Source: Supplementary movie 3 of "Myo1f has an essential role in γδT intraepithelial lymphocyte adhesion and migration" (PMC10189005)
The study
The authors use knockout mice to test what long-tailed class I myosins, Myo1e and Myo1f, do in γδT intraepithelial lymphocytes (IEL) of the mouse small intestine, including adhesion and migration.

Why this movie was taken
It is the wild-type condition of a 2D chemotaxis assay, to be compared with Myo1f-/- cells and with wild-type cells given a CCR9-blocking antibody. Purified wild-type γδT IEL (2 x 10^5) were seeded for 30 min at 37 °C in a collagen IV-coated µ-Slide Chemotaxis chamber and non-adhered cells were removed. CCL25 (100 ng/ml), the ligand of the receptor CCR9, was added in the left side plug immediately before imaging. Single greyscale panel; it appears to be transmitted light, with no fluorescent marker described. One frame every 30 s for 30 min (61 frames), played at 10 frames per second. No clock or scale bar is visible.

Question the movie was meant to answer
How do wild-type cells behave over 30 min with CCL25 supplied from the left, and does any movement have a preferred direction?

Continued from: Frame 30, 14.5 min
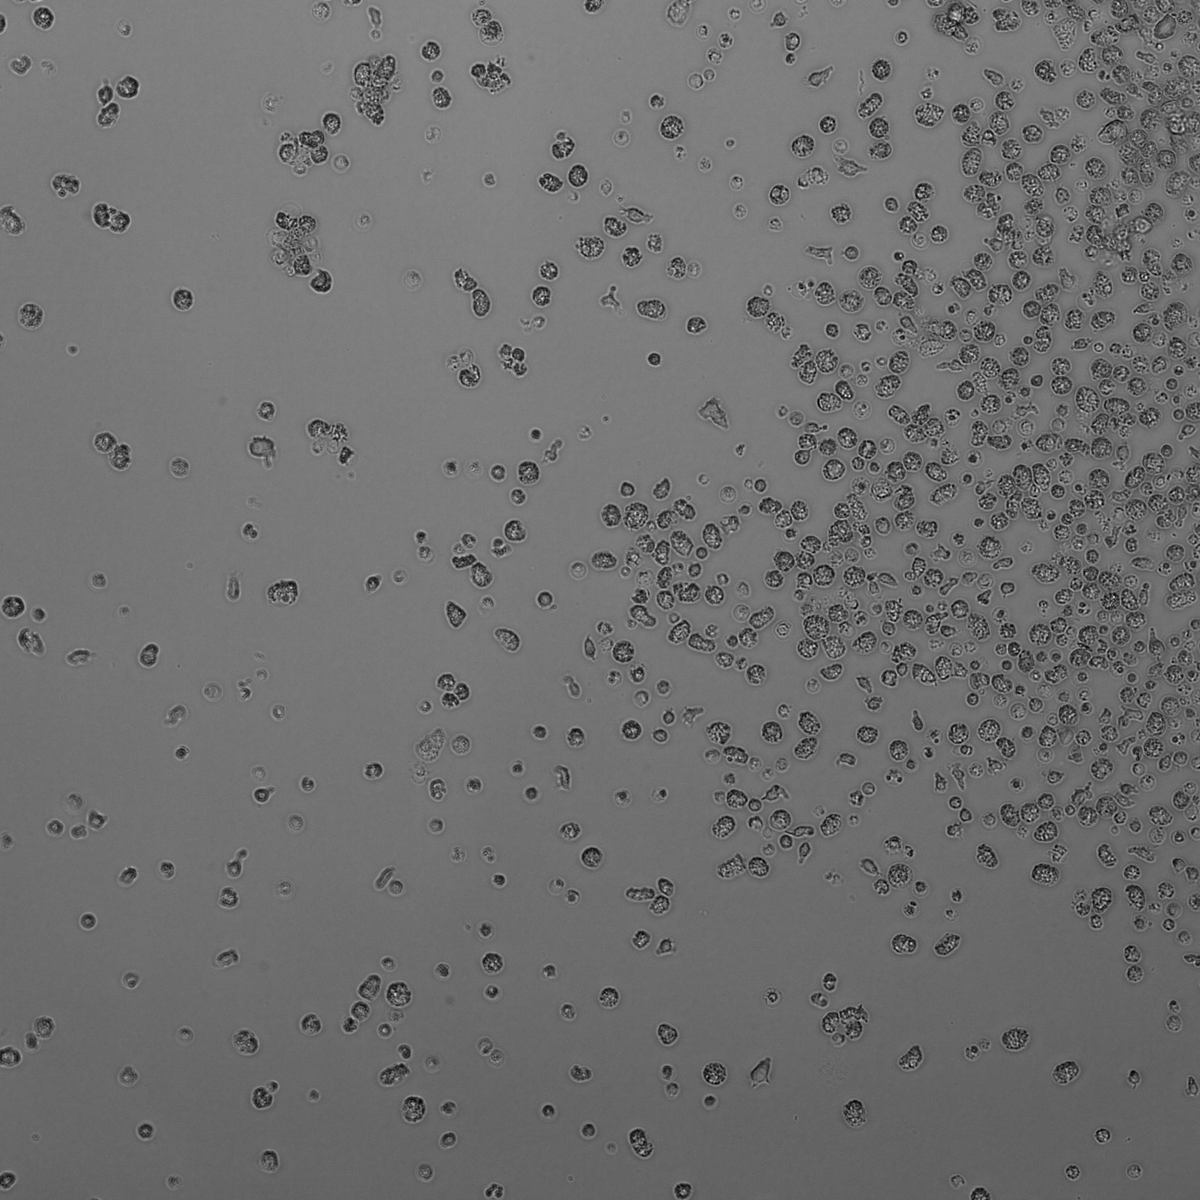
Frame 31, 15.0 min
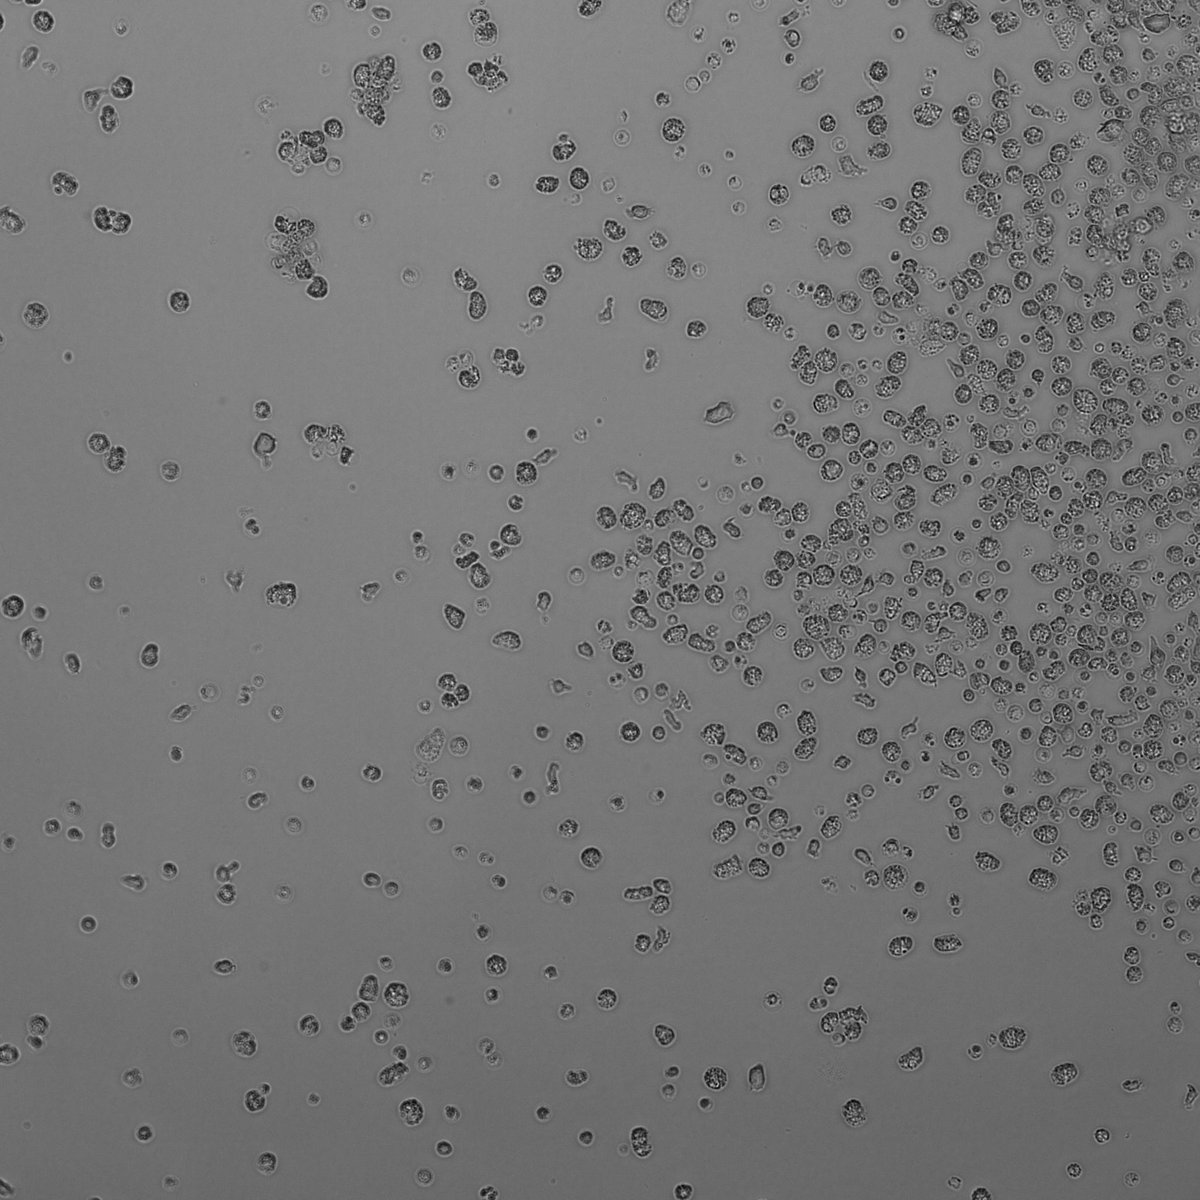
The crawlers are still cycling between spreading and contracting, and the best one loses ground while doing so. The crowd-edge cell pulls in its tail and corner and becomes a compact oval lying roughly along the gradient axis, yet its centre shifts slightly away from CCL25. This looks like a retraction phase without a net step, probably myosin II contraction before a new front commits.

New fronts also arise elsewhere: a small, dark, round cell in the gap flattens into a pale, irregular, elongated form almost in place. Rounding need not mean inactivity or death, and apparent paleness may partly report how flat a cell is. A three-pronged cell nearby draws out lengthwise and moves crosswise, while a tapered cell low in the sparse region shortens into an oval.

Most granular round cells shift a fraction of a diameter, and a few move slightly away from the source, so the drift is less uniform over 30 s. Headings remain mixed, giving no new support for CCR9 steering.

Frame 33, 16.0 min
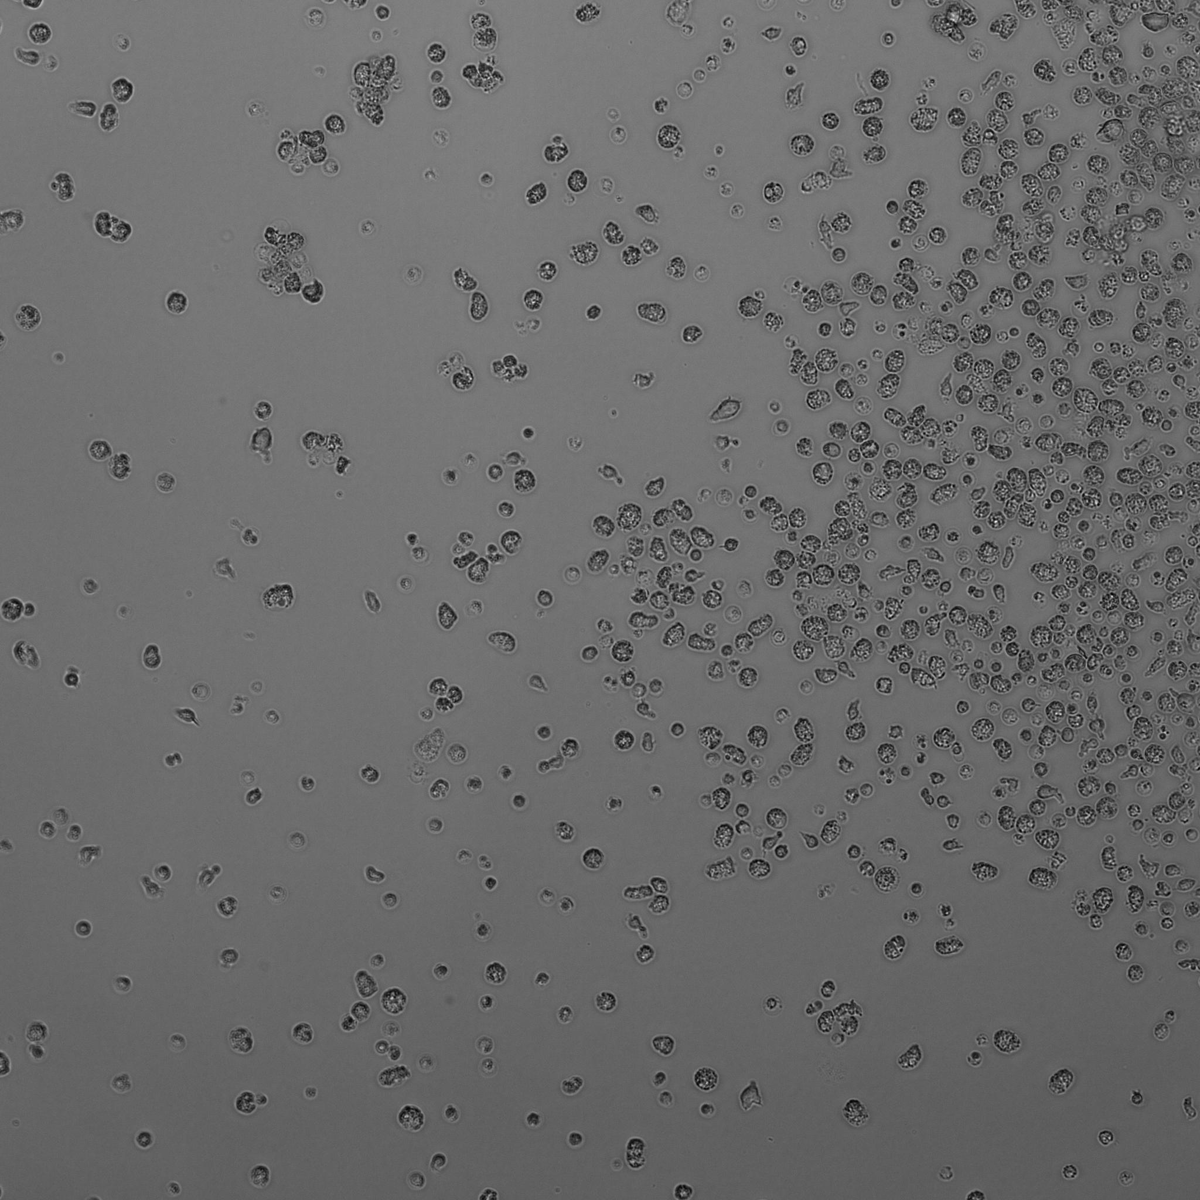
The crawlers are completing whole spread-and-contract cycles within about a minute, and most gain little ground. The crowd-edge cell goes from its compact oval to a three-cornered sheet with concave sides, then to a pointed oval, ending slightly farther from CCL25. Competing fronts pulling against shared attachments, then collapsing, would explain this, and myosin II probably drives the collapse. A small pale, flattened cell in the gap becomes round and dark as it moves slightly toward the source, the reverse of the earlier flattening, so paleness here does partly report flatness.

Headings remain mixed. A tailed cell below the crowd's front moves about a body length toward CCL25 with its tail behind, a pronged cell goes crosswise, and a small tapered cell in the sparse region elongates away from the source. Most round cells drift no more than about a quarter of a diameter. One clump shifts and reshapes while its lowest cell barely moves, probably because that cell anchors it. None of this strengthens the case for CCR9 steering.

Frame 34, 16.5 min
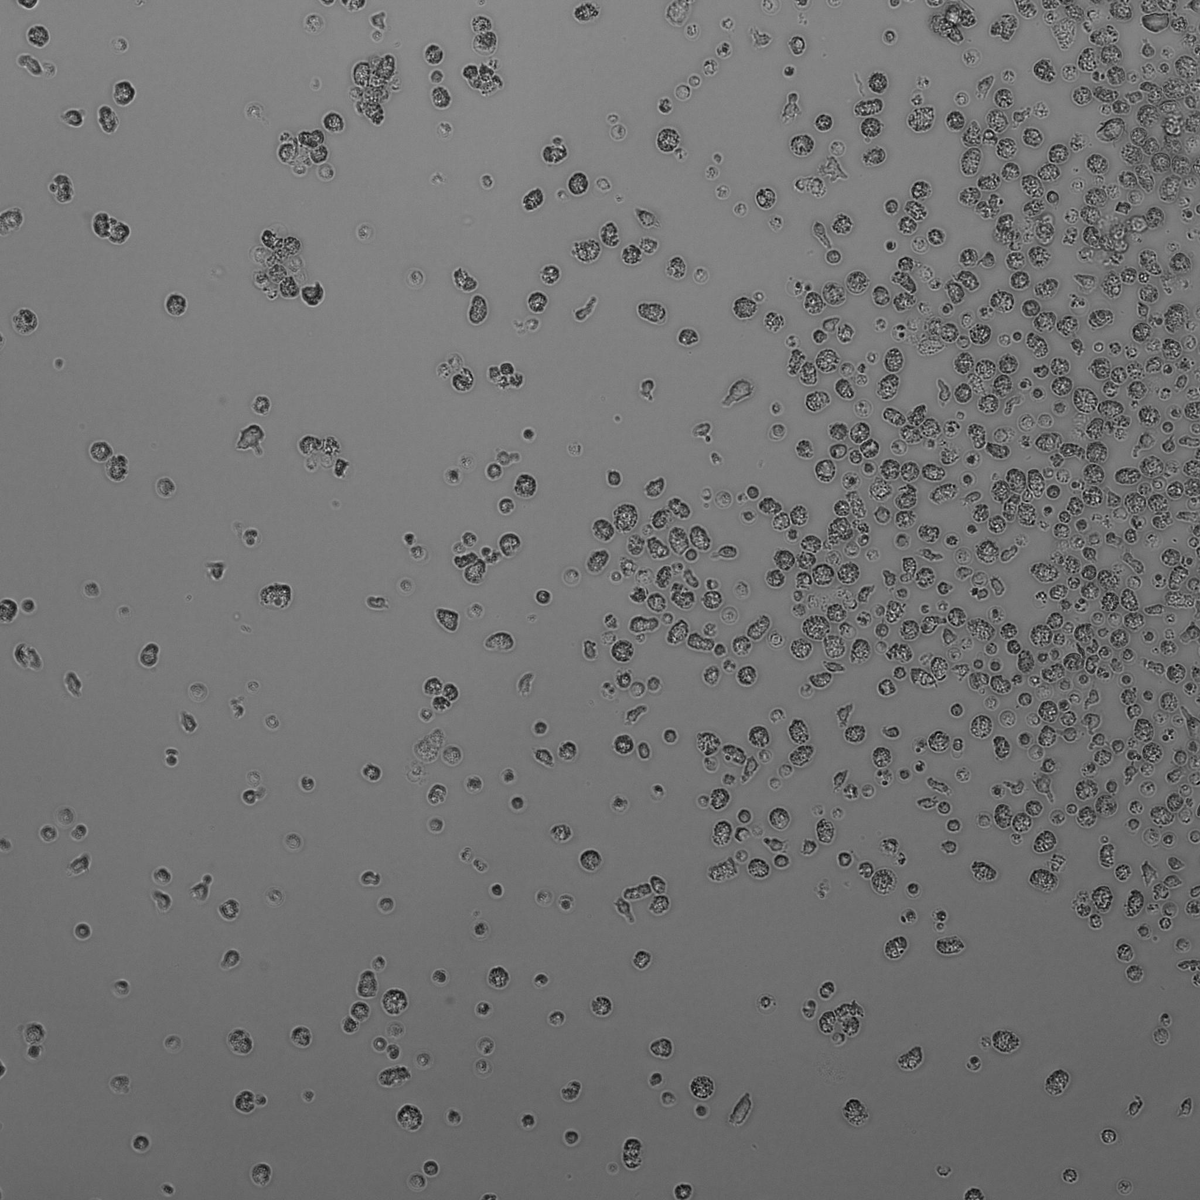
The crowd-edge cell has resolved its competing shapes into one clear front, and that front points away from CCL25. Its pointed oval becomes a teardrop with a broad leading end and a narrow tail facing the source, as it advances about half a body length away and to the side. This extends the small retreat of the last minute into a polarised reversal. Random turning explains it easily, though a shallow or unstable gradient could also produce it.

Polarity also switches on and off quickly elsewhere. A small dark round cell in the upper gap draws out into a thin, paler form within 30 s, while a tailed cell near the crowd rounds and darkens. Rapid actin and myosin remodelling probably drives both changes.

The large tailed cell in the sparse region still moves toward CCL25, about half a length with its tail trailing. Most granular cells stay round and barely shift. Opposed headings in two strong crawlers weaken the case for uniform CCR9 steering, though two cells cannot settle it.

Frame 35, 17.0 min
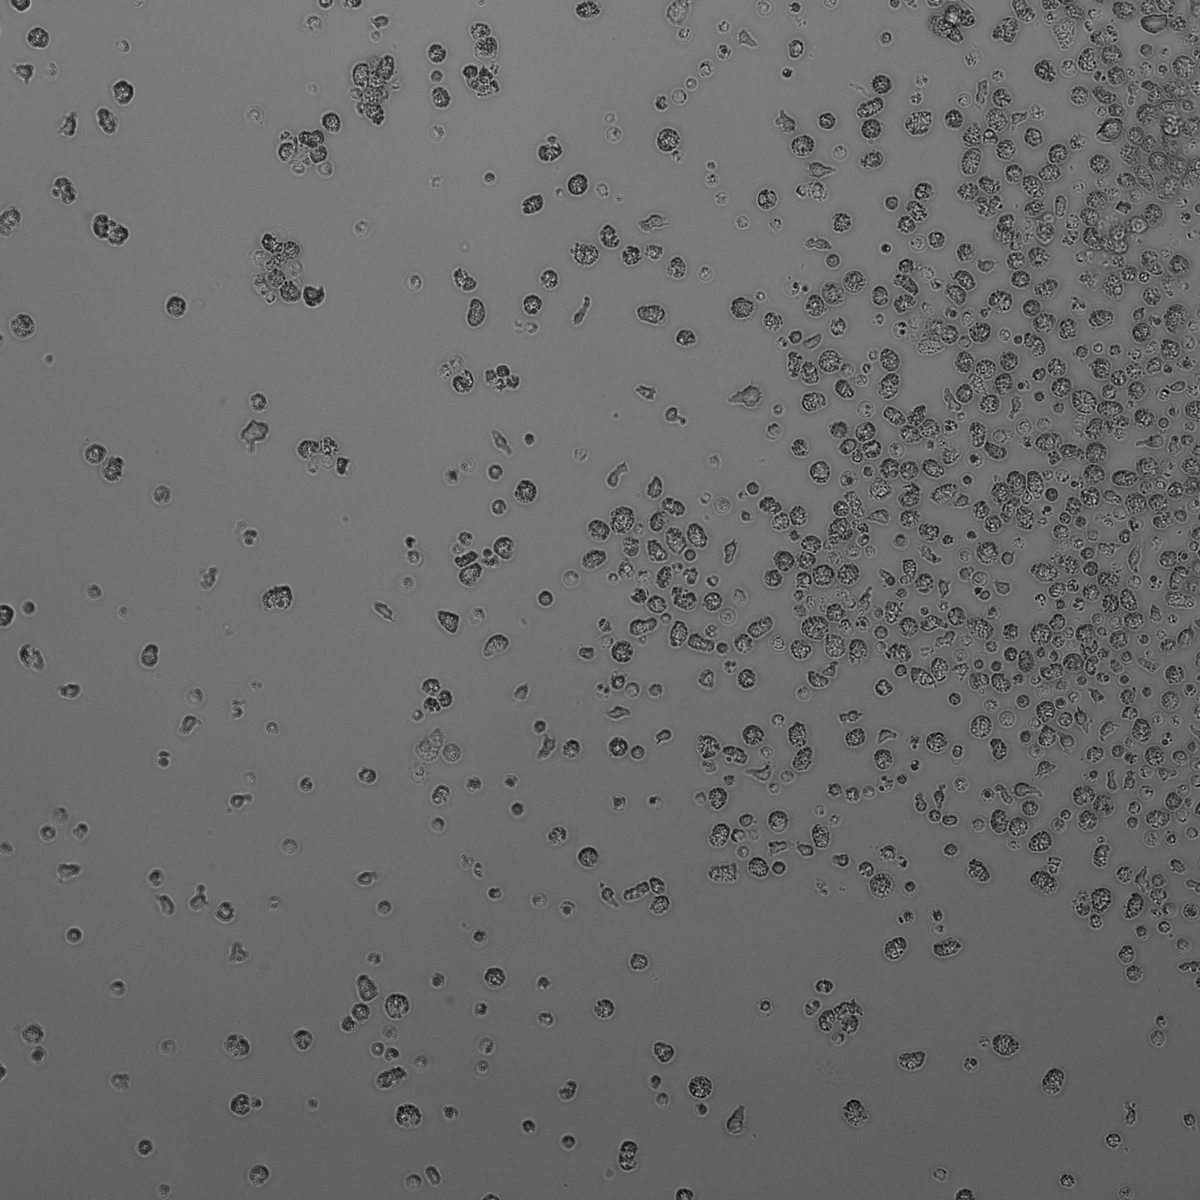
The crowd-edge cell keeps its reversed polarity: its tail still points toward CCL25 while its body advances about a third of a length away. Short spikes now break its smooth broad end, so the front is probably splitting into competing actin protrusions. The large tailed cell has stopped gaining ground. It widens sideways and shifts slightly across the gradient and away from the source, so its approach was not sustained.

Other cells change axis faster than they travel. An oval cell among the crowd's leading group turns roughly a right angle almost in place, and a small dark round cell nearby draws out into a curved, tailed form. A tapered cell low in the sparse region moves crosswise behind a broad front, while a small pronged cell in the gap appears to step one to two lengths toward CCL25.

Granular round cells drift only a fraction of a diameter. Frequent re-polarisation with short persistence fits random turning at least as well as CCR9 steering.

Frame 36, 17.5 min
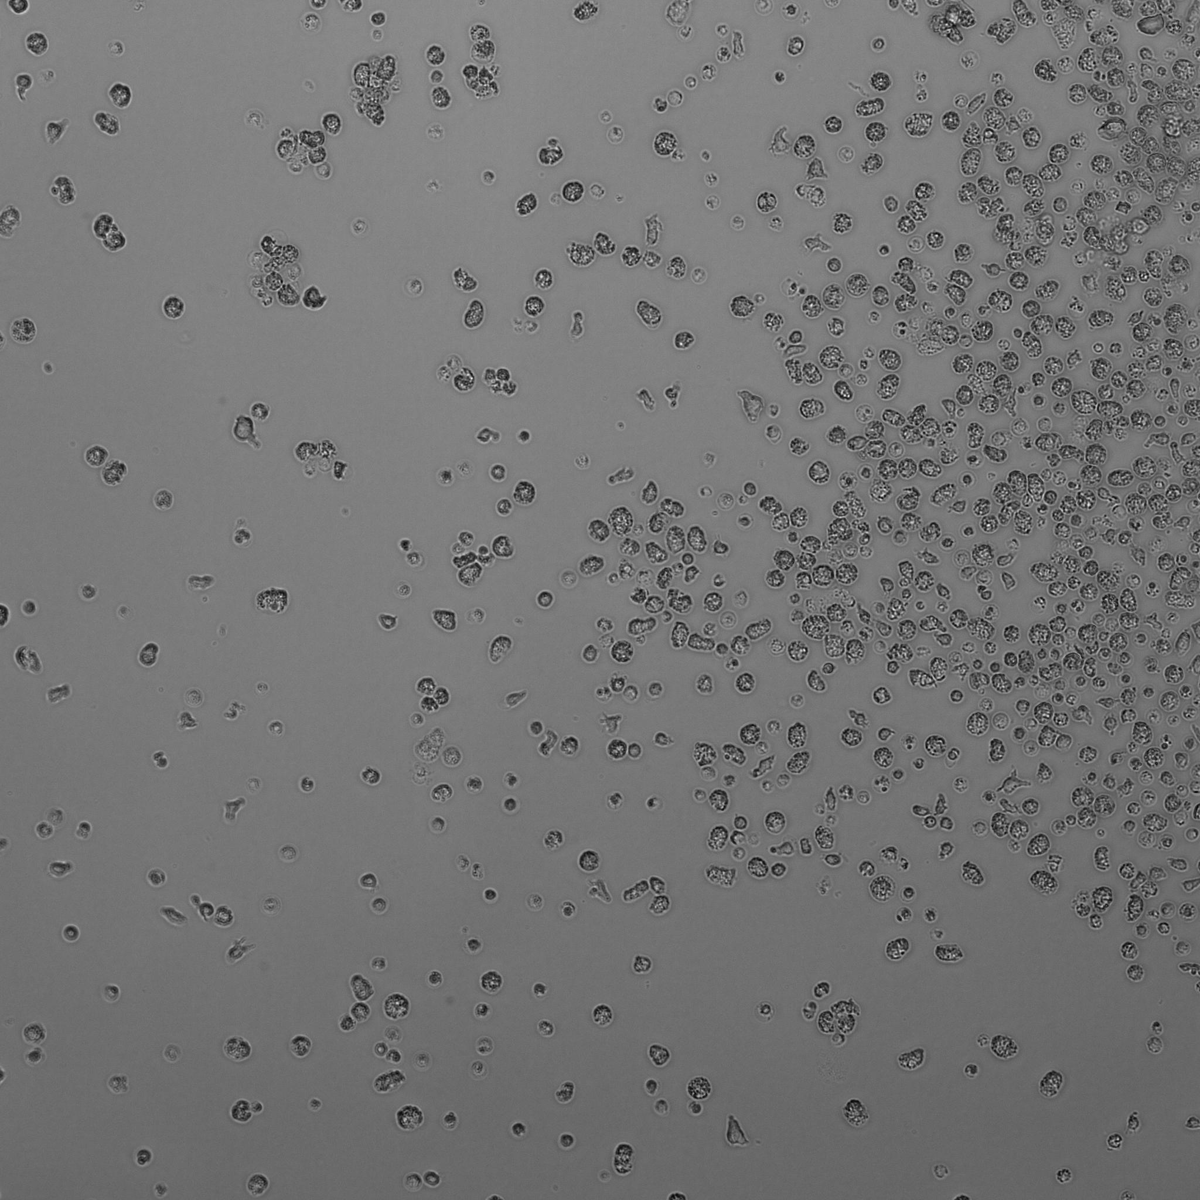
The crawlers are re-orienting more than travelling. The crowd-edge cell loses the teardrop axis it had while retreating: its corner beside the gap swings round, its spiky end smooths into an angular sheet, and its body shifts about a third of a length, mostly crosswise and only slightly away from CCL25. The clear rear-to-front axis of its retreat has thus dissolved within about a minute, probably because competing actin fronts now pull in several directions and the old tail is being drawn in.

The large tailed cell does the opposite, narrowing and moving about a third of a length toward the source with its tail behind, so its pause was temporary. Elsewhere, a small pronged cell turns roughly a right angle almost in place, an elongated cell among the leading group contracts as it edges toward CCL25, and a small curved cell in the gap steps over a body length crosswise.

Granular round cells barely drift. Renewed approach by one cell fits CCR9 steering, but the mixed headings still fit random turning equally well.

